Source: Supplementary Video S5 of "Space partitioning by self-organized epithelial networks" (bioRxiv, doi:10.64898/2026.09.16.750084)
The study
The authors seed human pancreatic duct epithelial cells (HPDE/H6c7 line) as single cells on a thin Matrigel layer, film them for days with label-free lensless holographic microscopy inside the incubator, and convert the images to graphs with their software, EpiNet.

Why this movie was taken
To compare drugs acting on actomyosin regulators. Five rows, labelled at right, top to bottom: Y27632 (ROCK inhibitor), blebbistatin (non-muscle myosin II inhibitor), control, ML7 (MLCK inhibitor), ML141 (Cdc42 inhibitor). Doses in the paper's other assays were 10, 1, 5 and 2 µM for Y27632, blebbistatin, ML7 and ML141. Four columns, left to right: reconstructed phase image (cells bright), binary segmentation (white = cell material), planar graph, and simplified (pruned, angle-filtered) graph. Graph nodes are coloured by number of links: none violet, one dark blue, two blue, three cyan. No fluorescent marker is used. The printed clock runs from 300 to 5820 min, about 60 min per frame. A scale bar is drawn in the bottom row; its length is not given in the text available.

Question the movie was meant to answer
How does the arrangement of the cells change over time, and does it differ between treatments?

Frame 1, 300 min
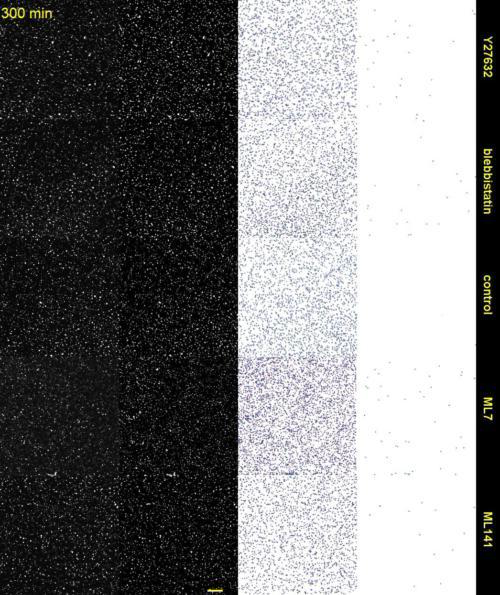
Human pancreatic duct epithelial cells are sitting as a dispersed population on a thin layer of Matrigel, a soft, laminin-rich basement-membrane gel. In the duct, such cells form a sheet joined by E-cadherin junctions; on soft matrix, other epithelial and endothelial cells are known to pull through integrins, strain the gel, move toward one another and join into cords or clusters. That pull comes from non-muscle myosin II on actin. MLCK and ROCK switch it on by raising myosin light-chain phosphorylation (ROCK also restrains the phosphatase), blebbistatin blocks the motor itself, and Cdc42 directs protrusion and polarity, partly upstream of contractility. The experiment asks which of these steps assembly needs.

At 300 min, the cells in all five conditions are still mostly single or in tiny groups: the phase images and masks show small, separate specks spread over the whole field, with no chains or enclosed gaps. The graphs agree, with mostly isolated or barely linked nodes, and pruning leaves almost nothing. No drug effect on architecture is evident yet. The ML7 graph has the densest nodes, but its brighter phase background may add false detections, so I would not read it as more cells. Seeding looks slightly uneven, notably under blebbistatin, and local density could later influence who meets whom.

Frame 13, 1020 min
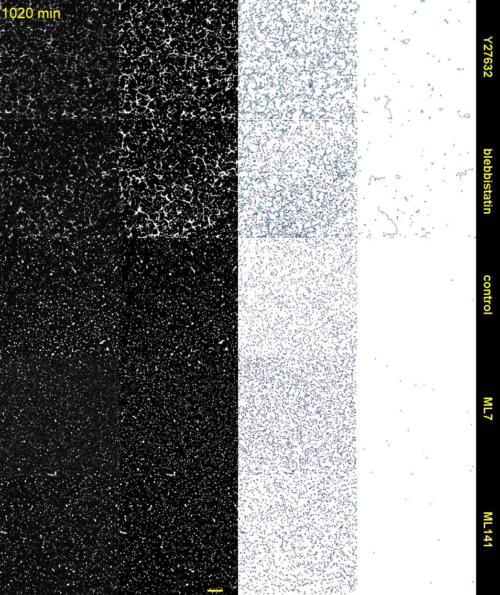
Lowering myosin II activity through ROCK or at the motor itself apparently speeds the joining of duct cells. Under Y27632, specks lengthen and link from about 540-660 min; blebbistatin follows slightly later, and by 1020 min both populations form branched chains, partly enclosing gaps. Their graphs gain links, and a few long paths and small loops survive pruning. Blebbistatin chains are thickest where seeding was denser, so proximity probably helps.

Control, ML7 and ML141 cells remain mostly separate or in small clumps. This weakens my earlier emphasis on strong myosin pull as the driver of assembly, and differs from endothelial cells on synthetic fibres, which stayed single under higher doses of both drugs (PMC6327038). Probably, a softer cortex lets cells spread and extend protrusions that reach neighbours and form adhesions, though single protrusions are not resolved here. Better survival of the treated cells is a weaker explanation at this stage: the summed phase signal, a rough index of cell mass, is about the same in Y27632, blebbistatin and control. ML7's lack of effect suggests that MLCK is not the main brake at this stage, or that its dose inhibits too little.

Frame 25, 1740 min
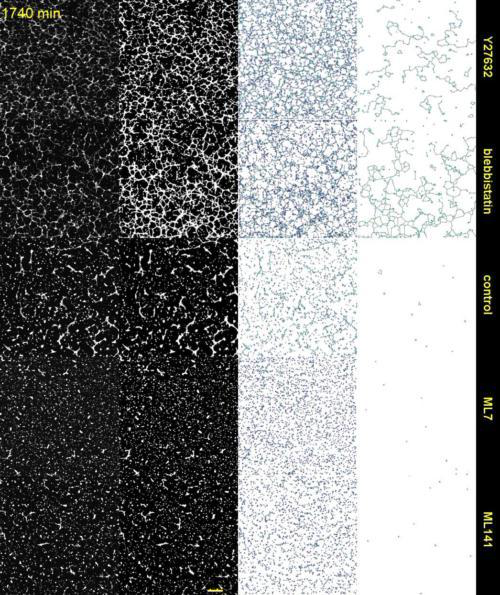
Myosin II-inhibited duct cells have now joined most of their local chains into one meshwork, while ROCK-inhibited cells still hold dense but separate patches. Blebbistatin cells connect first where they were densest, by about 1380 min, and the mesh then spreads into the sparser area; about nine tenths of its pruned graph is now one piece. Under Y27632, long paths survive pruning mainly after 1500 min, and the largest piece is still well under half. The abrupt blebbistatin rise fits percolation: each new contact bridges chains that are already long. Blebbistatin cords enclose wider gaps than the finer Y27632 mesh, perhaps reflecting different residual tension.

Control cells start forming chains at about 1260-1380 min and now make short, thick, branched segments that remain mostly unconnected. Normal contractility therefore probably delays joining rather than preventing it, and compacts the cells once they touch.

ML7 and ML141 cells remain mostly single with a few short clumps, now behind control. This corrects my reading of ML7 as having no effect: MLCK and Cdc42 probably help cells extend or move toward neighbours. The same study's film of isolated cells fits this for Cdc42: ML141 cells stay round and nearly in place for over 4 h, while control and myosin-inhibited cells elongate and move; some compact ML7 cells still move. Since blebbistatin does the opposite, ML7's delay cannot simply be loss of myosin force; local MLCK action, off-target effects or toxicity are possible.

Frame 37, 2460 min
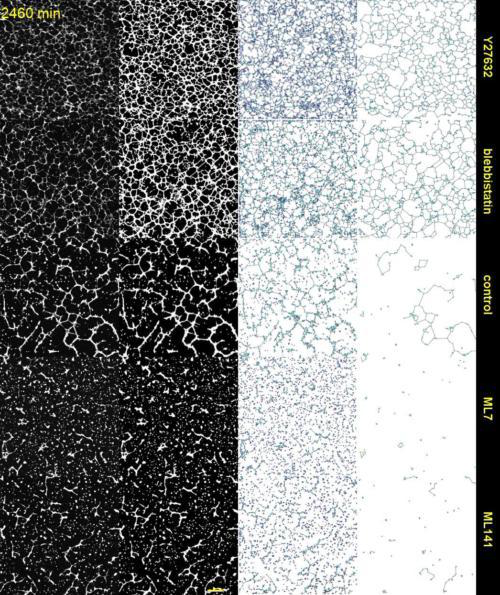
Duct cells with ROCK or myosin II inhibited have closed their meshworks into a field-wide lattice of polygons. Y27632 patches merge abruptly at about 1800-2100 min, so both treatments now form one connected sheet of cords. Blebbistatin cells fill most of their sparser area by about 2220-2340 min, and in both treatments the open paths that survived pruning become adjoining loops. Growth is shifting from linking chains to closing gaps. Y27632 loops still look somewhat finer.

Control cells lengthen their thick segments and fuse them into branched cords. The first large loops close around 2220-2340 min, where clumps were densest, while many single cells remain in the wide gaps. Control now carries as much cord as the inhibited fields did about 15-21 hours earlier, so a lag of roughly half a day at the first chains has grown. It also makes a coarser network, probably because contractile cells gather into fewer, thicker cords that must span longer distances.

ML7 and ML141 cells now make short branched chains, ML141 slightly ahead, resembling control near 1740-1860 min. They are delayed rather than blocked, which weakens severe toxicity as an explanation; slower movement or protrusion, or partial inhibition, fits better.

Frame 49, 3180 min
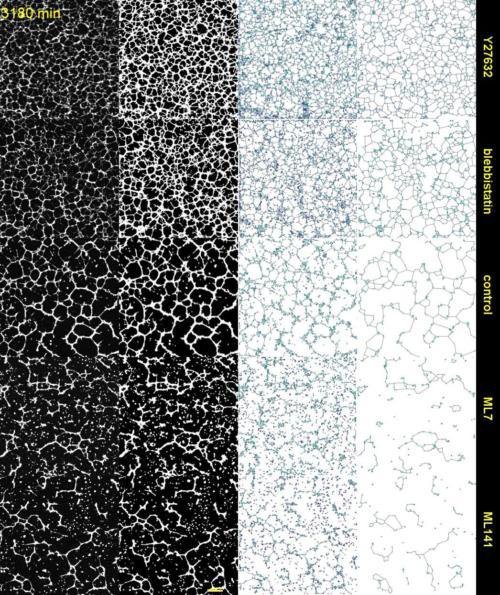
The control duct cells now cross from separate branched cords to one network spanning most of the field. Free cord ends meet neighbouring cords, mainly from about 2820 min, and the pruned graph turns from a few local loops into many adjoining polygons. Fewer single cells remain in the gaps, probably because cords recruit them, though some may have died. The thick cords and wide, rounded gaps suggest that intact contractility keeps tissue compact and under tension, which shape alone cannot prove.

ROCK- or myosin II-inhibited cells keep their lattices and mainly subdivide or fill the remaining large gaps, so their fast phase is over.

ML7 and ML141 cells lengthen chains and close their first loops, mostly after 2940 min, but their paths now separate. ML7 cells overtook ML141 near 2700 min and carry about 1.4 times as much cord, as much as control had only some 6 hours earlier, although their chains are still mostly unjoined. ML141 cells resemble control about 14-16 hours earlier, and their cord length has barely grown since 2940 min. ML7 cells therefore probably started late and then assembled quickly, perhaps as inhibition faded, whereas ML141 cells seem to be persistently poor at adding cord.

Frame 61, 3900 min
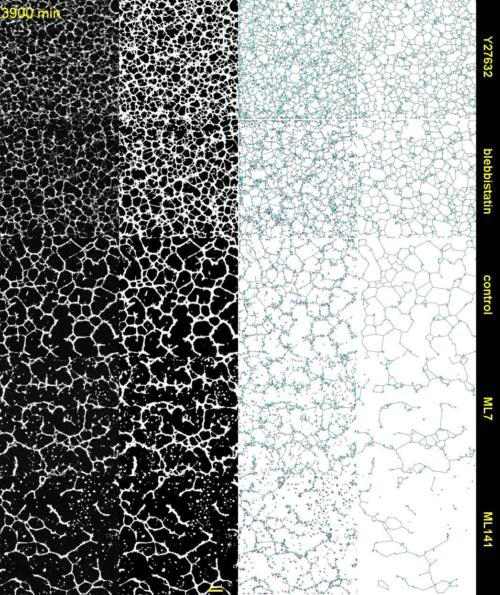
The control duct cells are now finishing a network and starting to remodel it. Cords close many remaining openings, mostly in the upper half of the field, and the pruned graph shows polygons through most of it; one large opening in the lower part stays unclosed, lined by free cord ends. Total cord length peaks near 3720 min, so building is giving way to rearrangement. Some cords run strikingly straight between junctions, as expected of strands under tension, though no force is measured here.

ROCK- or myosin II-inhibited cells largely hold their finer lattices. Blebbistatin cells complete loops in formerly open patches while their gaps become more rounded, so low contractility still permits slow rearrangement.

ML7 cells fuse chains into long cords and adjoining loops. They now carry about as much cord as control did 12-15 hours earlier, but only about half of it is joined into one piece. ML141 cells gradually join into one branched path with a few loops, leaving isolated thick clumps and a patch of mostly single cells. Their total cord length stopped rising near 3300 min and is only just over half of control's, so their assembly has stalled rather than merely lagged. Probably ML141 cells gather locally but seldom bridge wide gaps, consistent with impaired Cdc42-guided protrusion; uneven density could also contribute.

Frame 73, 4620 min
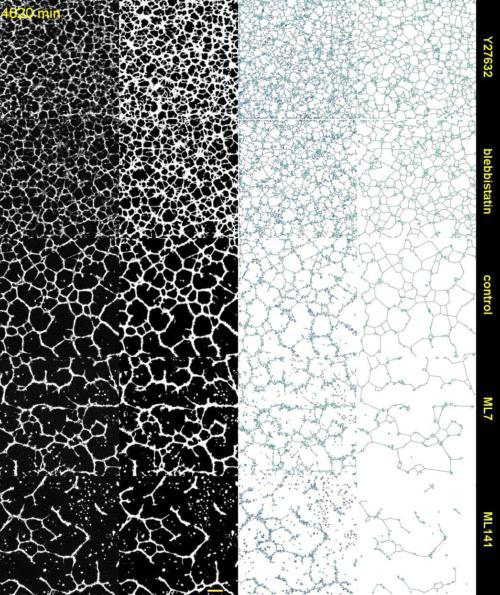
The contractile duct cells have passed from building a network to tidying and tightening it. Control cords lose about a tenth of their length while thickening, mainly because dead-end branches inside gaps withdraw and a few small meshes shrink into junctions. Partition loss is not one-way: the large opening in the lower part is walled off near 4140 min when free cords meet, and the number of gaps there is almost unchanged. This is what a strand network under tension would do: unsupported ends retract, and cords anchored at both ends straighten.

ML7 cells pull into smoother, thicker cords and join most of them across the field. One line runs almost straight from side to side, although a thin bridge forms part of it. Many single cells nearby disappear, probably recruited although death is possible. This suggests that substantial contractility remains despite ML7.

ML141 cells shorten their cords before ever connecting the field, by about a fifth: small loops and side branches withdraw into thicker strands, and a patch of single cells persists. From about 4260 min the main path is tied to the lower cords by only a faint, intermittently detected strand, so links are now weakening as well as forming.

ROCK- or myosin II-inhibited cells keep fine, field-wide lattices, with blebbistatin cells filling remaining open patches. Low contractility probably slows coarsening, as in A431 cells on Matrigel, where both drugs slow hole growth (PMC6834294), although more cells per area would also help.

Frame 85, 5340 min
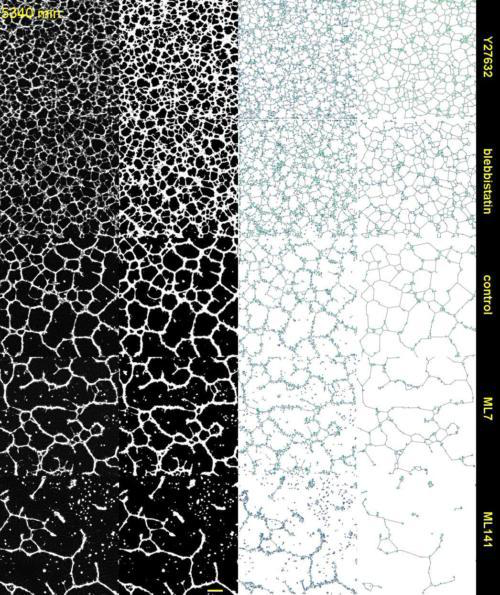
The contractile duct cells keep coarsening their network, and control cells now show how partitions are lost: small meshes close. A row of small gaps in the lower part narrows into slits, and a small ring nearby fills in to become a thick junction, while surrounding gaps take over the space. Tension along the surrounding cords would favour this. New partitions also appear. In the upper field a free spur reaches the opposite wall near 4800 min and divides a gap; other spurs jut into gaps without reaching across. I see no clear rupture of a thick control cord, and the network stays connected with straighter-sided polygons, so loss is partly balanced by new growth.

ML7 cells draw their cords into long, smooth boundaries around large gaps, nearly all now part of one network. A small ring rounds up and loses almost half its open area, the same kind of mesh closure.

ML141 cells shorten or detach free branches and lose about a fifth of their cord length, yet their main path is firmly tied to the lower cords again from about 4680-4740 min and then straightens and thickens. Cdc42-inhibited cells can therefore restore a weakened link, though a patch of single cells persists.

ROCK- or myosin II-inhibited cells hold fine lattices with local reshaping. They lose only about 3-4% of their cord length, against about 8% in control and ML7, which fits a link between contractility and coarsening.

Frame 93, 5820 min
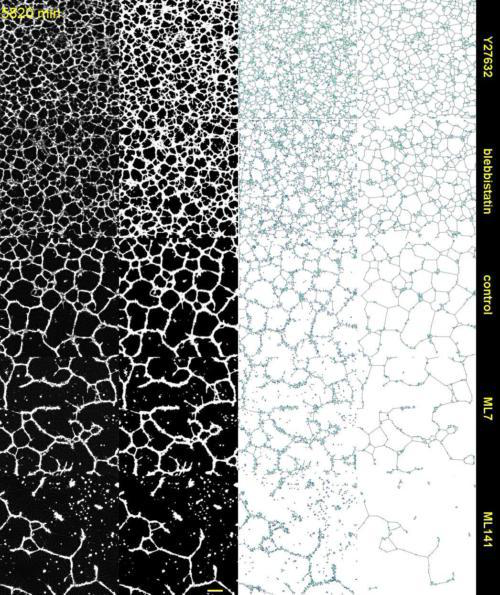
The contractile cords keep being reshaped, losing some links and making others. In ML7 the line that ran almost straight across the field parts at its thin bridge, at about 5400-5460 min, and the gaps on either side merge. The remaining stump stays thick and its free end withdraws slowly over hours. The bridge had long been faint, so a weak link thinning under load fits better than a thick cord snapping; an initial recoil would be too fast for hourly frames. The small ML7 ring nearly closes.

In the upper control field, a spur grows from one wall across a large gap and meets the opposite cord near 5520 min, splitting the gap. Elsewhere a thin partition fades and parts near 5580 min, merging two gaps, while a new small loop beside it shrinks. The control network is in turnover, with division of large gaps offsetting part of the loss.

ML141 cells keep one sparse main path, but it is still shrinking: cord length falls by about a tenth, isolated segments contract into clumps, and the patch of single cells persists though thinned.

ROCK- or myosin II-inhibited cells still hold fine, field-wide lattices, with some blebbistatin gaps slightly rounder and cords thicker. Their phase signal keeps rising, while control has been level since about 3600 min and ML141 falls, so growing cell mass may help keep these late lattices dense. Over the movie, lower myosin activity goes with earlier, finer and more durable networks.

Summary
Duct epithelial cells seeded singly on soft Matrigel assemble into cords and then polygonal networks, probably by spreading or moving until they touch, adhering, and pulling the joined strands into shape through myosin II. At 300 min, all five populations are dispersed. Cells with ROCK or myosin II inhibited link from about 540-660 min, join most of the field at about 1400-1600 min (blebbistatin) and 1800-2100 min (Y27632), and hold a fine lattice from about 2460 min that coarsens only slowly. Control cells start chains at about 1260-1380 min, connect most of the field by 3180 min, and build thicker cords around wider gaps. After cord length peaks near 3720 min their network turns over: dead-end branches withdraw, small meshes close, an occasional thin partition parts, and spurs grow across large gaps to divide them. ML7 and ML141 cells start about 10-12 hours behind control. ML7 cells then assemble quickly into long, thick cords that join most of the field by about 4600 min; ML141 cells stop adding cord near 3300 min and then lose about half of it, ending with one sparse path beside many single cells. Contractility therefore probably slows early joining and drives later compaction and coarsening, though force was not measured.

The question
Yes: the cells pass from single cells to chains to connected polygons, and treatment changes both the timing and the outcome. Y27632 and blebbistatin give earlier, finer, more stable lattices than control (1740, 3180 and 5820 min); from 3900 min to the end they lose about 6-7% of their cord length, control about 17%, ML7 about a quarter and ML141 over 40%. ML7 and ML141 delay assembly and leave sparser networks (3180 and 4620 min), with ML141 the least connected at the end (5820 min). The movie answers clearly that these five fields differ, but only partly whether the drugs' intended targets explain it. Each condition is one field, and cell number is not controlled. Similar phase signal up to 1740 min in Y27632, blebbistatin and control argues against extra cells as the cause of early linking, but the inhibited fields gain more signal later, so growth or survival may help keep their lattices dense. Off-target effects and fading inhibition remain possible.

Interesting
1. ML7 acts opposite to blebbistatin and Y27632, delaying assembly (1740 min). MLCK may support local protrusion while ROCK sustains cortical tension, or ML7 may act off target. The early gain from myosin inhibition also contrasts with endothelial cells on synthetic fibres, which failed to form networks under higher doses of both inhibitors (PMC6327038). The difference is clear here; its cause is uncertain. Test with MLCK or ROCK1/2 knockdown, dose series, phospho-myosin staining and traction measurements.

2. Contractile networks lose partitions mainly by small meshes closing and branches withdrawing, and regain them when spurs cross gaps (control, near 4800 and 5520 min). Breaks occur in thin strands: the ML7 line parts at a thin bridge by about 5460 min. Tension is the likely driver, as slower hole growth in myosin-inhibited A431 cells suggests (PMC6834294), but cell death could also thin strands. I am fairly sure of the events, less of the cause. Test with laser cutting, E-cadherin and death reporters, and blebbistatin added after assembly.

3. ML141 cells leave a patch of singles near established cords through 5820 min, while their cords shrink. Cdc42 may be needed to spread and move: in the same study's film of isolated cells, ML141 cells stay round and nearly in place. Some may instead be dead, or too sparse. Confidence is moderate for poor movement, low for the cause. Test with viability dyes, single-cell tracking, matched densities, drug washout and Cdc42 knockdown.

